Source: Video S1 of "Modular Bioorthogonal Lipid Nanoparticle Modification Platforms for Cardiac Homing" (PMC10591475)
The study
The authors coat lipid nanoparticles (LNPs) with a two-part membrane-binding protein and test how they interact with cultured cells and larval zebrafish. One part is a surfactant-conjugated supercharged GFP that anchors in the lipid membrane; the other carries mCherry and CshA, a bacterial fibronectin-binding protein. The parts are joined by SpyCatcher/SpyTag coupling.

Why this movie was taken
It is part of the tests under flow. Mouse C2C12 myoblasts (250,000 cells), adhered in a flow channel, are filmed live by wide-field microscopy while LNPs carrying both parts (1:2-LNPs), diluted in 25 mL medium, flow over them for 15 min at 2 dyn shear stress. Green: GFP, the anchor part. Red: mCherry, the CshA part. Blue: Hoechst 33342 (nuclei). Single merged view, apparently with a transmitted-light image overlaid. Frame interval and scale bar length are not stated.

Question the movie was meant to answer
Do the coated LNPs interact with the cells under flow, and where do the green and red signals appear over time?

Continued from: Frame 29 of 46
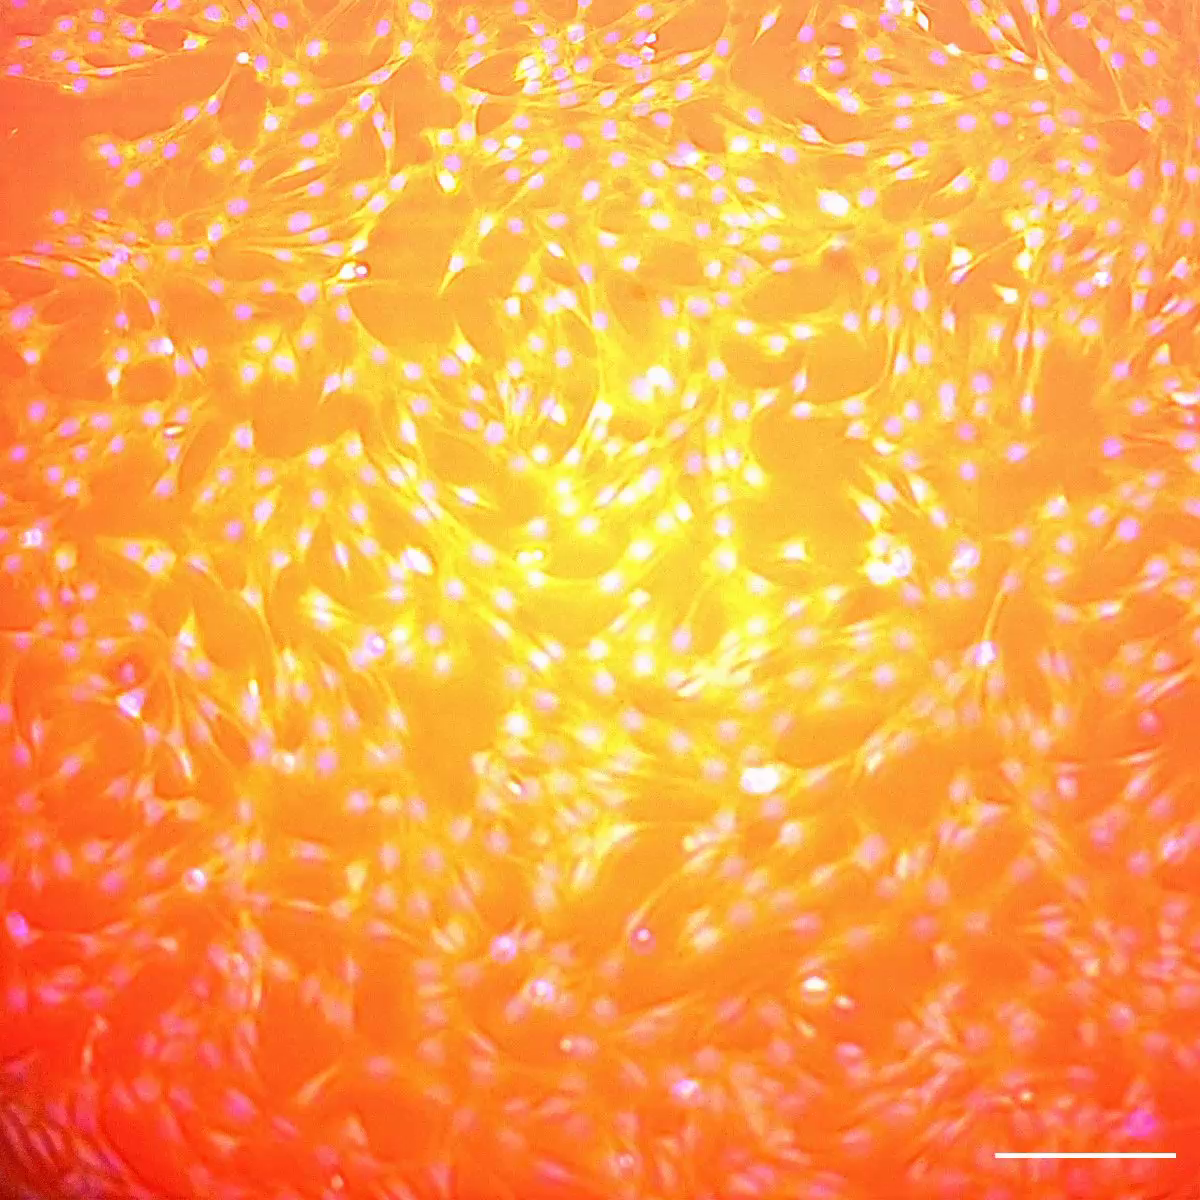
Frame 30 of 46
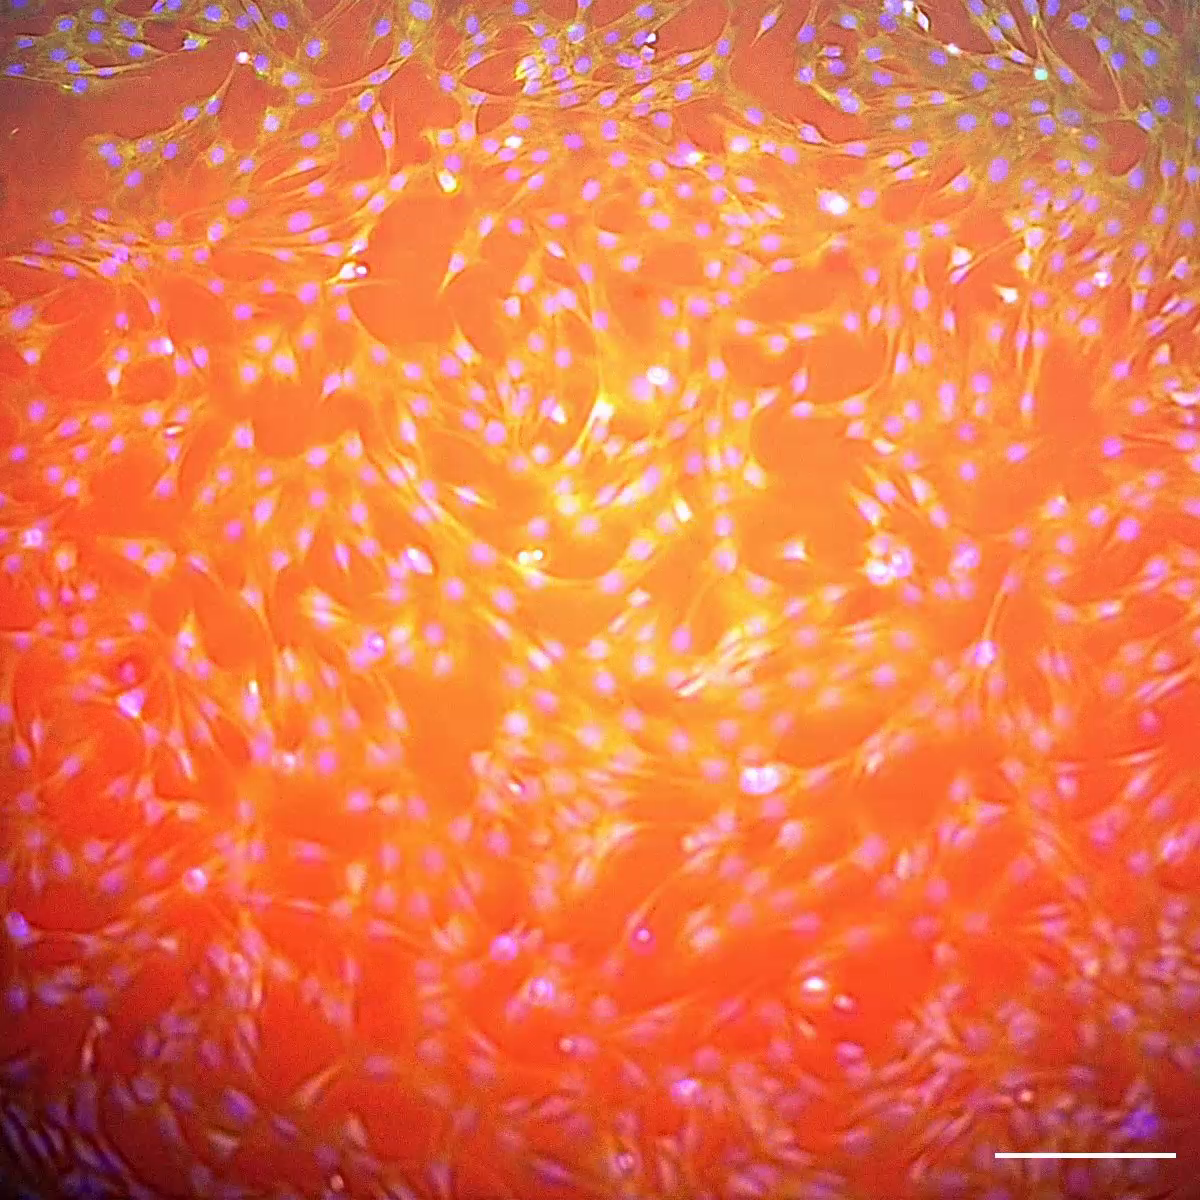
The myoblasts keep both their shape and their own GFP signal while a field-wide GFP haze drops away in a single frame step. GFP falls by almost the same amount over cells and over the gaps beside them, so the cells' excess over the gaps is unchanged; no process retracts and no nucleus shifts. Release from the cells or quenching inside them would have reduced that excess, and a plain drop in exposure or gain would have shrunk it in proportion, so neither explains the loss well. The cell-associated GFP thus survives, as particles held on or in the cells would, though autofluorescence may contribute.

Two causes remain. The passing medium may now carry far fewer particles, which fits the absence of the streaks that crossed the field in frames 27 to 29. A shift in the display's black level would also remove a nearly even amount everywhere, and the fall is indeed only slightly larger in the bright centre.

mCherry leaves the display ceiling at the edges and corners for the first time, so its true fall cannot be measured. There it is slightly higher over most cells than over gaps, but no more than the transmitted-light contrast could give, so binding through CshA remains unproven.

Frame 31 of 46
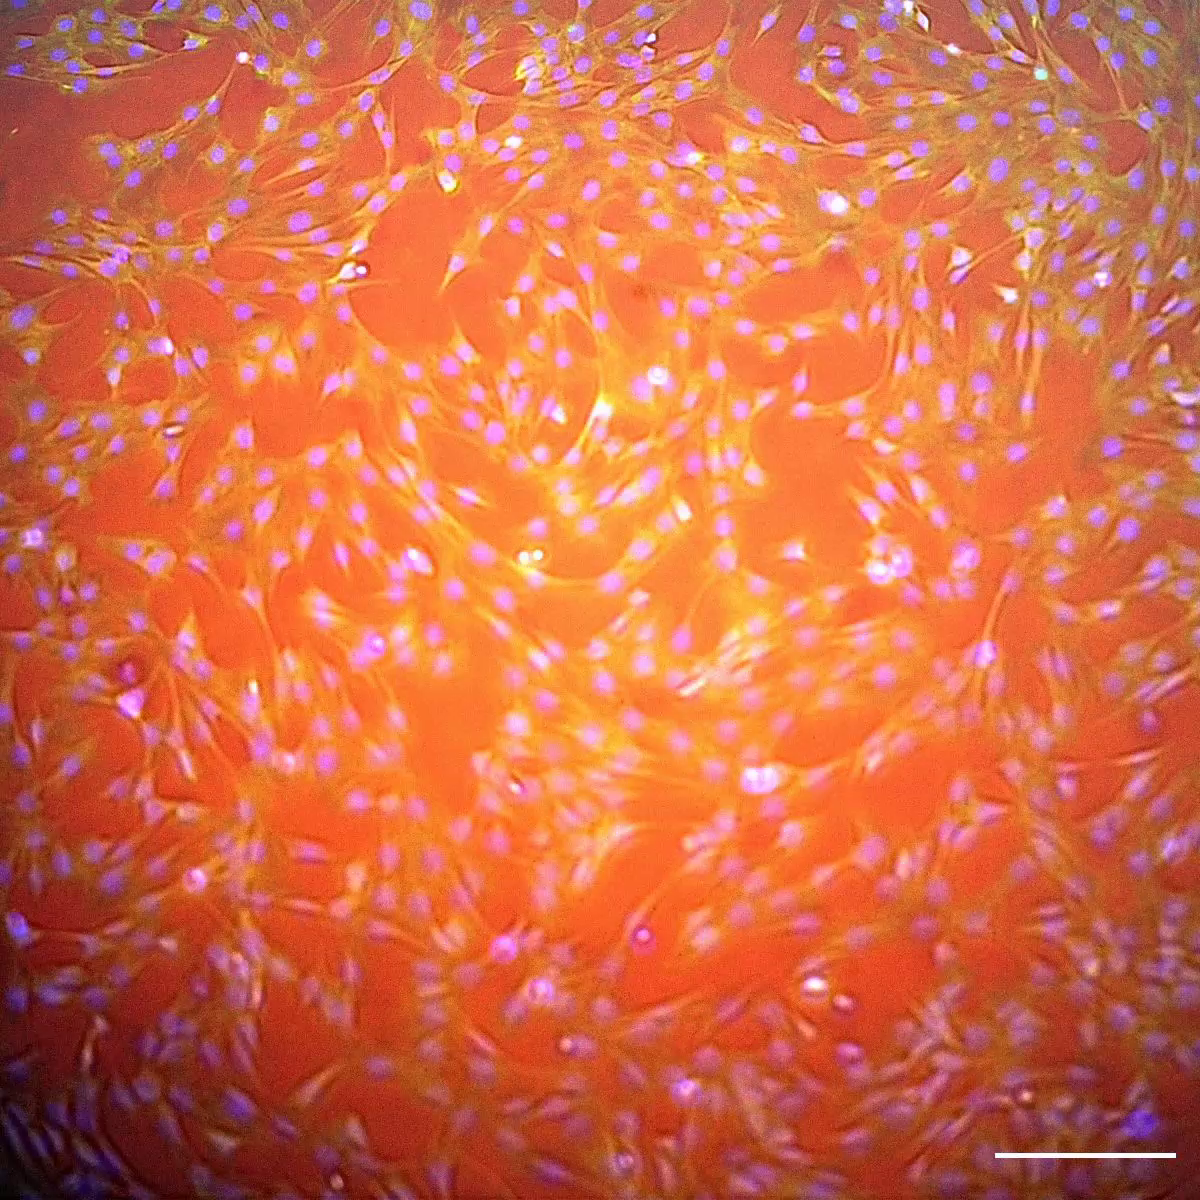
The medium over the myoblasts probably carries fewer suspended particles now, leaving a cell-associated GFP pool easier to see. mCherry haze falls again, most strongly at the sides and lower edge of the field, and GFP haze thins over cells and gaps by equal, smaller amounts. The cells' GFP excess over the gaps is unchanged, and GFP can now be followed over bodies and fine processes among cells at the lower left where mCherry had masked it. This supports GFP retention on or in the cells, but unmasking is not new capture, and autofluorescence could contribute.

Where mCherry is no longer saturated, it forms mainly a smooth haze, brightest toward the centre, over cells and gaps alike. Cell outlines appear in it only weakly: most cell areas are slightly higher than the nearest gap and some are lower, a difference small enough to come from the transmitted-light overlay and uneven illumination. CshA concentrated on cell surfaces is therefore neither shown nor excluded. A further exposure or display change also remains possible.

Nuclei, processes and gap margins hold their places, so neither renewed retraction nor detachment explains the shift. The central pair stays attached.

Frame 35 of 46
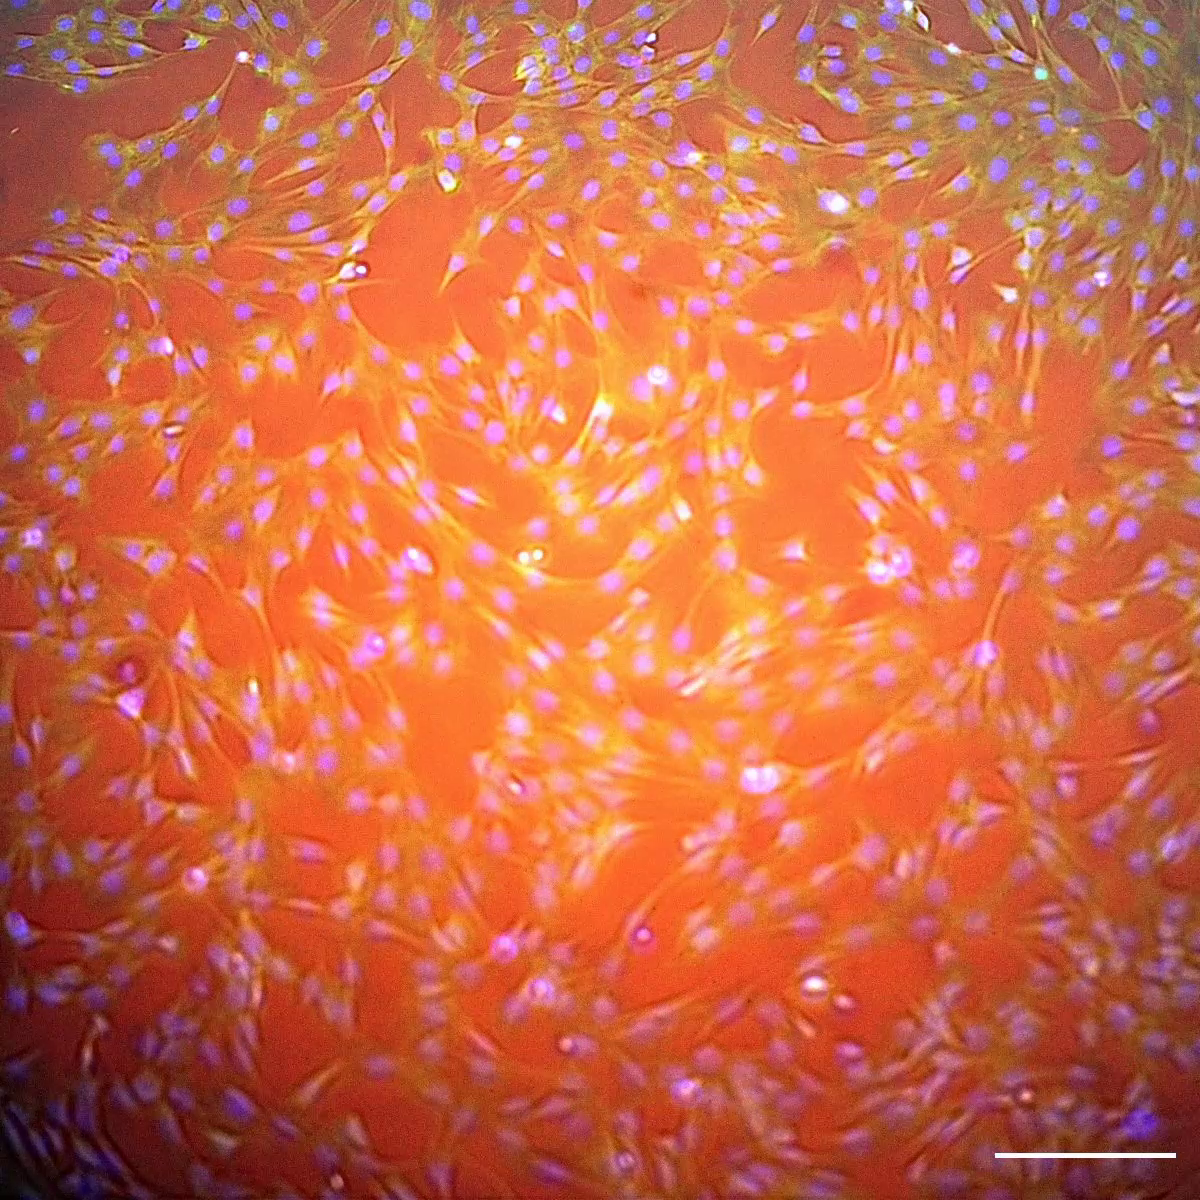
The myoblasts are in a quiet phase: nuclei, tapered processes and gap margins hold their positions from frame 31 to 35, so the remaining adhesions still balance contraction and shear. Faint GFP streaks cross in frame 33, so flow continues, but the medium now carries few bodies bright enough to see; this says little about single LNPs, which are too small to resolve.

GFP is nearly constant over gaps, and the cells' excess above them eases by only a few percent. Cell-associated GFP therefore looks retained rather than growing.

mCherry weakens further toward the upper corners and edge without a matching fall in GFP. Much of this comes in frame 34, when mCherry drops along the upper side but brightens along the lower side. Cells losing CshA would not do that across bare gaps and in opposite directions at once, so uneven illumination, display or mixing of the medium is more likely. Separation of the mCherry-CshA part from its GFP anchor is possible but untested here. mCherry still does not clearly trace the cells.

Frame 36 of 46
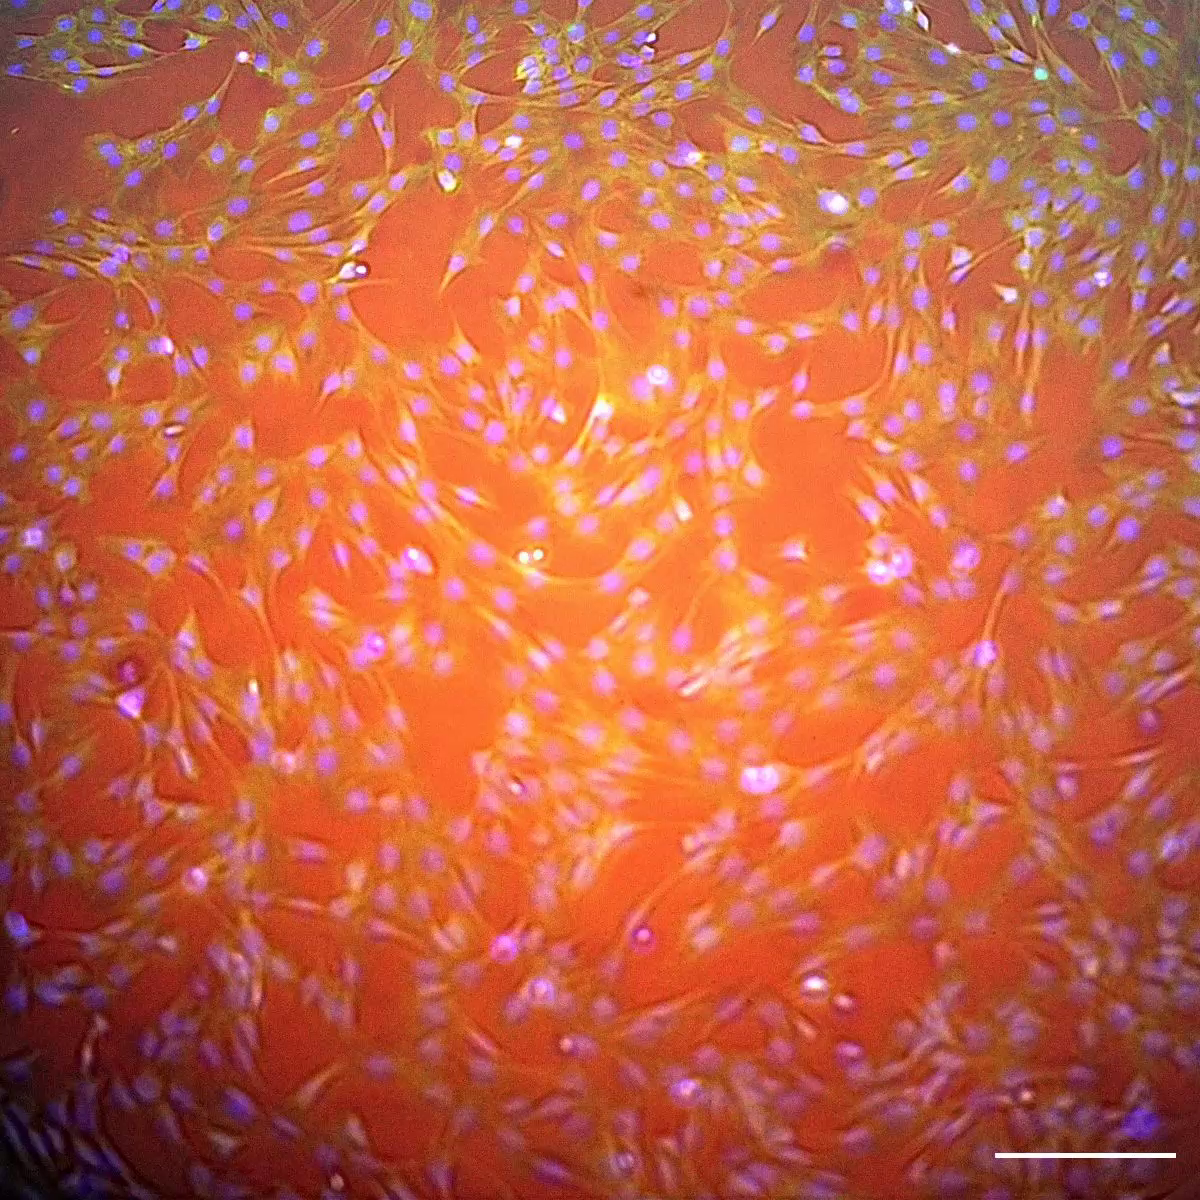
The myoblasts remain in their quiet phase, and the small change here lies mainly in the medium or the imaging rather than in the cells. GFP haze thins slightly over bare gaps and cells alike, most in the centre, and mCherry dims by a similar amount everywhere it is not saturated. Fewer suspended particles would lower both signals, since intact particles carry both proteins, but a small exposure or display shift would do the same within one frame step.

The cells' GFP excess over the gaps dips by only a few percent, and cell bodies and fine processes still stand out. Most of the cell-associated GFP pool therefore persists as the background falls, as retained particles would, although autofluorescence could still contribute. One thin, faint GFP streak crosses near the upper edge, so medium is still flowing and still carries an occasional body. Nuclei, tapered processes and the central pair hold their places, so there is no sign of renewed retraction or detachment.

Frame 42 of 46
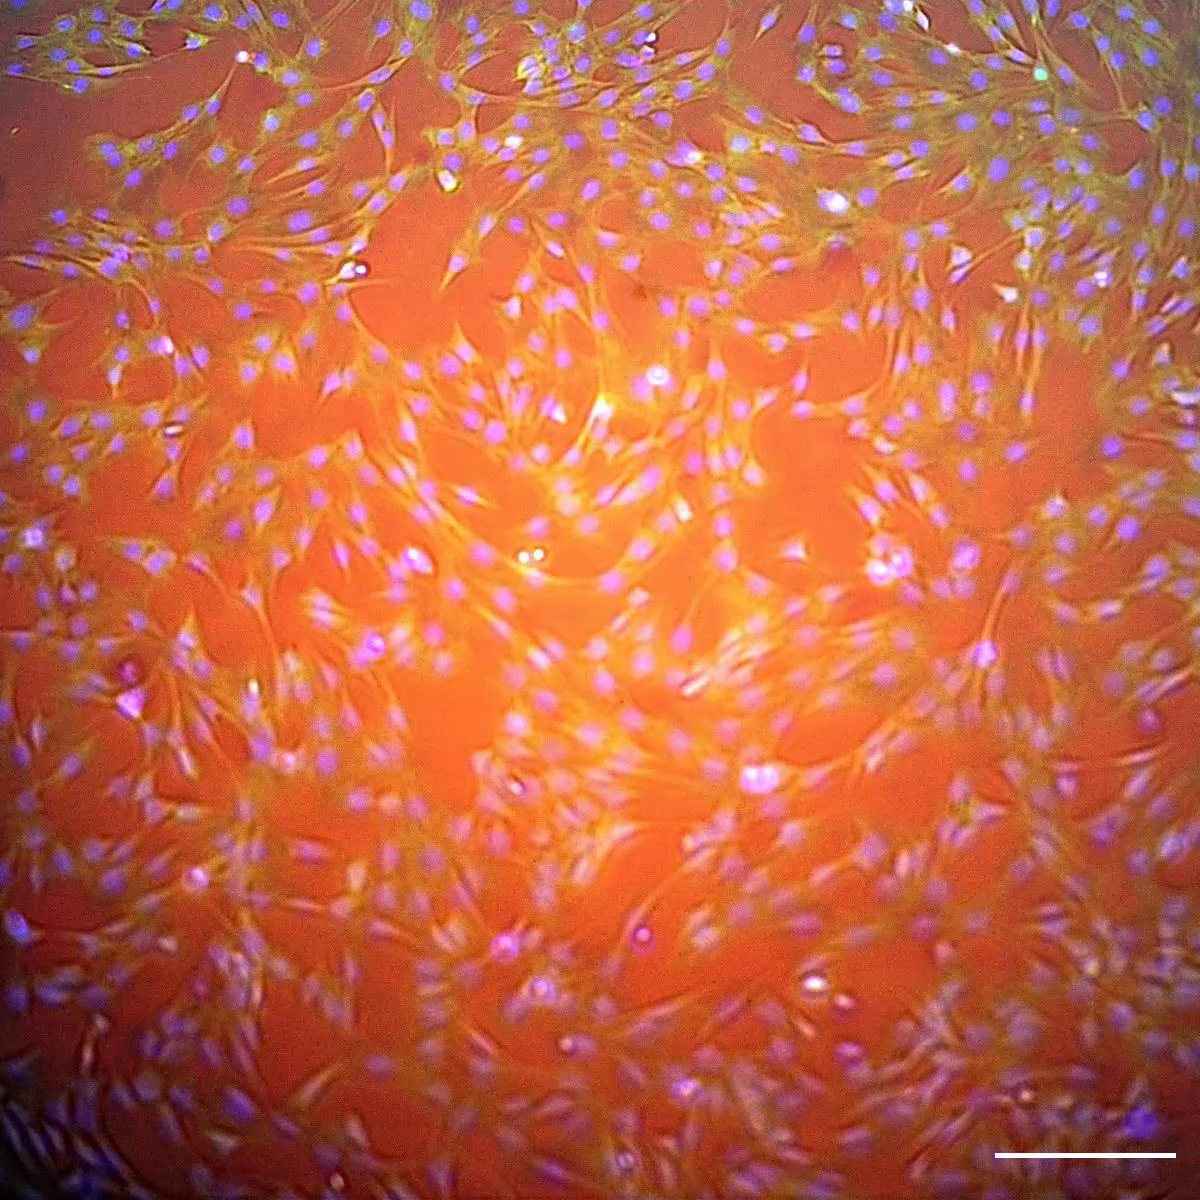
The myoblasts stay in their quiet phase through frame 42: nuclei, tapered processes and gap margins keep their places, so the adhesions left after retraction still hold against contraction and continuing shear. One broad, faint GFP streak crosses the lower right of the field in frame 42 and none of the bodies is seen to settle, so flow still brings an occasional cluster past without visible capture.

GFP haze rises slightly over gaps and cells alike by frame 38 and then partly eases, leaving it a little above frame 36. A change that reverses this way and favours neither cells nor gaps probably reflects fluctuation in suspended particles or in imaging rather than new capture. GFP still marks cell bodies and fine processes, and its excess over the gaps is flat to slightly lower, so any retained pool is no longer growing visibly; autofluorescence could contribute. mCherry changes little overall and still does not clearly trace the cells, so CshA's part in holding particles remains unproven. The bright central pair stays attached.

